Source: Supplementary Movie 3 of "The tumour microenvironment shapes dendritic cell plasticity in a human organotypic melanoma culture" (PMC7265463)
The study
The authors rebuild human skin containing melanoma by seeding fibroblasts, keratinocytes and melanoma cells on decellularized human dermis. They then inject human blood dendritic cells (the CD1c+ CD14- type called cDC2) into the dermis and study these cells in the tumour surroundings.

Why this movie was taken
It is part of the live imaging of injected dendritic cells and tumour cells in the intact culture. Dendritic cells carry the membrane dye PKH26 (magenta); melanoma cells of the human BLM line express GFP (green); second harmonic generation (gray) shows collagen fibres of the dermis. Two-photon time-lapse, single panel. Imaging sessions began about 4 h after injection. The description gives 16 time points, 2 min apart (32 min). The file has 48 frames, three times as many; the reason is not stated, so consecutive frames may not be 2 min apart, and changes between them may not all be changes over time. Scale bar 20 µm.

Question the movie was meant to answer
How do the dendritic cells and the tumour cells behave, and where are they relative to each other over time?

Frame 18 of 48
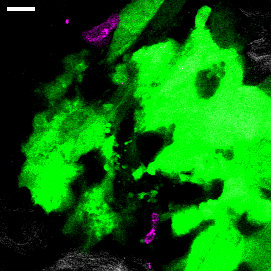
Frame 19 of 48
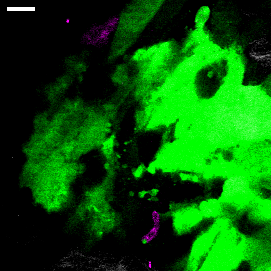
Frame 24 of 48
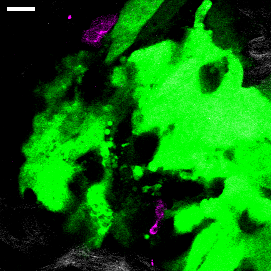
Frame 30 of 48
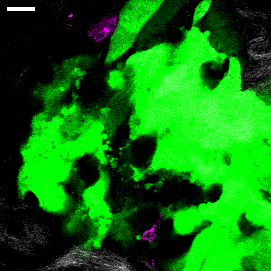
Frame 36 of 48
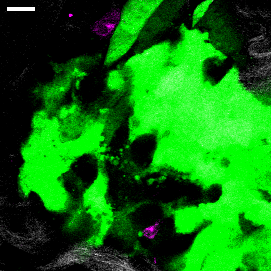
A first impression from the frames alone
A melanoma-derived spot travels with one cDC2 through elongation, slight separation, reversal and rounding without being enclosed. Seen: a GFP spot about 3 µm wide becomes clear at the cell tip around frames 18-19. It separates by only about 1 µm (frames 23-24), moves outward as the swelling end returns (frames 25-30), follows the cell as it rounds (33-38) and ends pressed into its edge. Nearby melanoma cells shift much less during the outward move. Known: cDC2s can engulf or nibble tumour material. Inference: the spot may be tethered cargo, for example held by a receptor or a thin unresolved membrane link. A stalled or frustrated uptake, or a piece drawn from a melanoma process below the plane, would also fit. It could still be a debris particle pushed by chance, or the tip of an out-of-plane melanoma process.

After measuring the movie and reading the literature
Immune cell pushes a tumour droplet, barely pulls
In one filmed cell in rebuilt human skin, a dendritic cell and a 3 µm GFP-positive droplet, probably shed by a melanoma cell, stay side by side for about an hour without visible uptake; they move outward together by about 5 µm once, and the droplet hardly follows either time the cell tip draws back.

The cause cannot be settled from this movie: one plane, one cell, no blockade. The motion can be described.

A round GFP body about 3.3 µm wide sits at the far end of the lower cDC2 from frame 18-19 to the end. It looks like the many blebs nearby, so a melanoma origin is likely, though inferred. If one file frame is 2 min, as Fig. 3e labels matched to Movie 2 indicate and Methods allow, the pair stays together for about 58 min.

Much of the apparent travelling is tissue drift. After subtracting nearby collagen motion, the spot is nearly still from frame 30 on, with a net shift of 0.2 µm along the axis. The reported following during rounding is therefore mostly drift.

One event remains. Between frames 27 and 30 the swollen cell end swings outward and spot and tip move together, 4.9 and about 5.6 µm. Of 48 GFP features followed over those frames, only the spot moved 4 µm or more outward. In both tip withdrawals, frames 22-25 and 30-33, the tip retreats about 2-2.7 µm while the spot follows by 0.6 and 0.3 µm, and a gap of about 2 µm opens. Four segmentations and two drift references agree.

This fits a loose body being pushed better than a taut tether. Three measurements speak for some sticking. Spot and tip steps stay correlated when the push is left out, about 0.78 in three of four segmentations and 0.48 in the strict one, although shared drift error can raise this. The spot crept about 1.9 µm the way the tip withdrew over frames 19-25, as neighbouring blebs also did. And in Movie 2 a dim particle seems to be carried on a cDC2's rear edge, with unproven identity. Part of each withdrawal could also be the cell leaving the plane. Engulfment is not seen.

The paper already shows this pair: Fig. 3f is about frame 28-29, with the spot at the cell tip under 'Interaction', and the legend speaks of prolonged interaction with fragments. Supplementary Fig. 5 counts GFP overlap but tracks no particles. A reviewer asked whether such contacts are stochastic, and the authors could not say. Contact without uptake is known in microglia. What is added is one push and two weakly followed withdrawals in one cell; fast z-stacks and many contacts are needed for more.

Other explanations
1. Weak or slack adhesion (receptor tether, stalled uptake), about 0.33. For: contact for about 58 min; residual correlation without the push; overlap at 17-18; narrow tip toward the spot at 30-31; seemingly carried particle in Movie 2. Against: follows only about 15-25% of 2 of 2 withdrawals; no visible link across the gaps; no cup.
2. Tip of an out-of-plane melanoma process, about 0.1. For: single plane; 5 µm z step; green processes nearby from frame 32. Against: steady round size during a 5 µm move; no other GFP feature moves with it.
3. Drift or focus artefact for the whole pattern, about 0.07. For: real drift and brightening field; tip withdrawal may partly be the cell leaving the plane, which would weaken the no-pull result and cannot be tested here. Against: collagen and dot move less than 1 µm in 27-30.
4. Completed engulfment: not seen in this plane.

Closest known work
Nearest: PMC7265463 (source, opened): same spot and contact as a still; no motion analysis. What is left as new is only the motion: 1 shared advance, 2 withdrawals barely followed.
PMC9674339 (opened): zebrafish microglia; about 40% of phagocytic cups around apoptotic neurons abort. Same: contact without uptake. Differs: cell type, clear cups, no target displacement in the passages read.
PMC4669813 (opened in part): Mer tethers apoptotic cells separately from engulfment; molecular work in macrophages.
PMC4358226 (opened in part): lymph node macrophages associate with and take up melanoma particles; uptake is seen there.
PMC12307229 (abstract only): leukocytes push outward on surroundings; no particle.
Searches 23-27, 30, 31, 35, 36 found no report of a DC pushing a tumour bleb; title and abstract searches are weak evidence of absence.

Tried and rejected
Drift for the whole pattern: rejected for frames 27-30, accepted for most motion after 30. Interleaved z planes as the reason for 48 frames: no period-3 pattern, and Fig. 3e times match one frame per 2 min in Movie 2. Claim that the spot-tip correlation depends on the push: tested and withdrawn. Strong elastic tether: not supported. Phase-correlation script failed, replaced by template matching. Single-bleb tracking in a check jumped and was not used. Cell mask in a check lost part of the cell after frame 28; its centroid and length, and the centroid shift in a check, are not used.

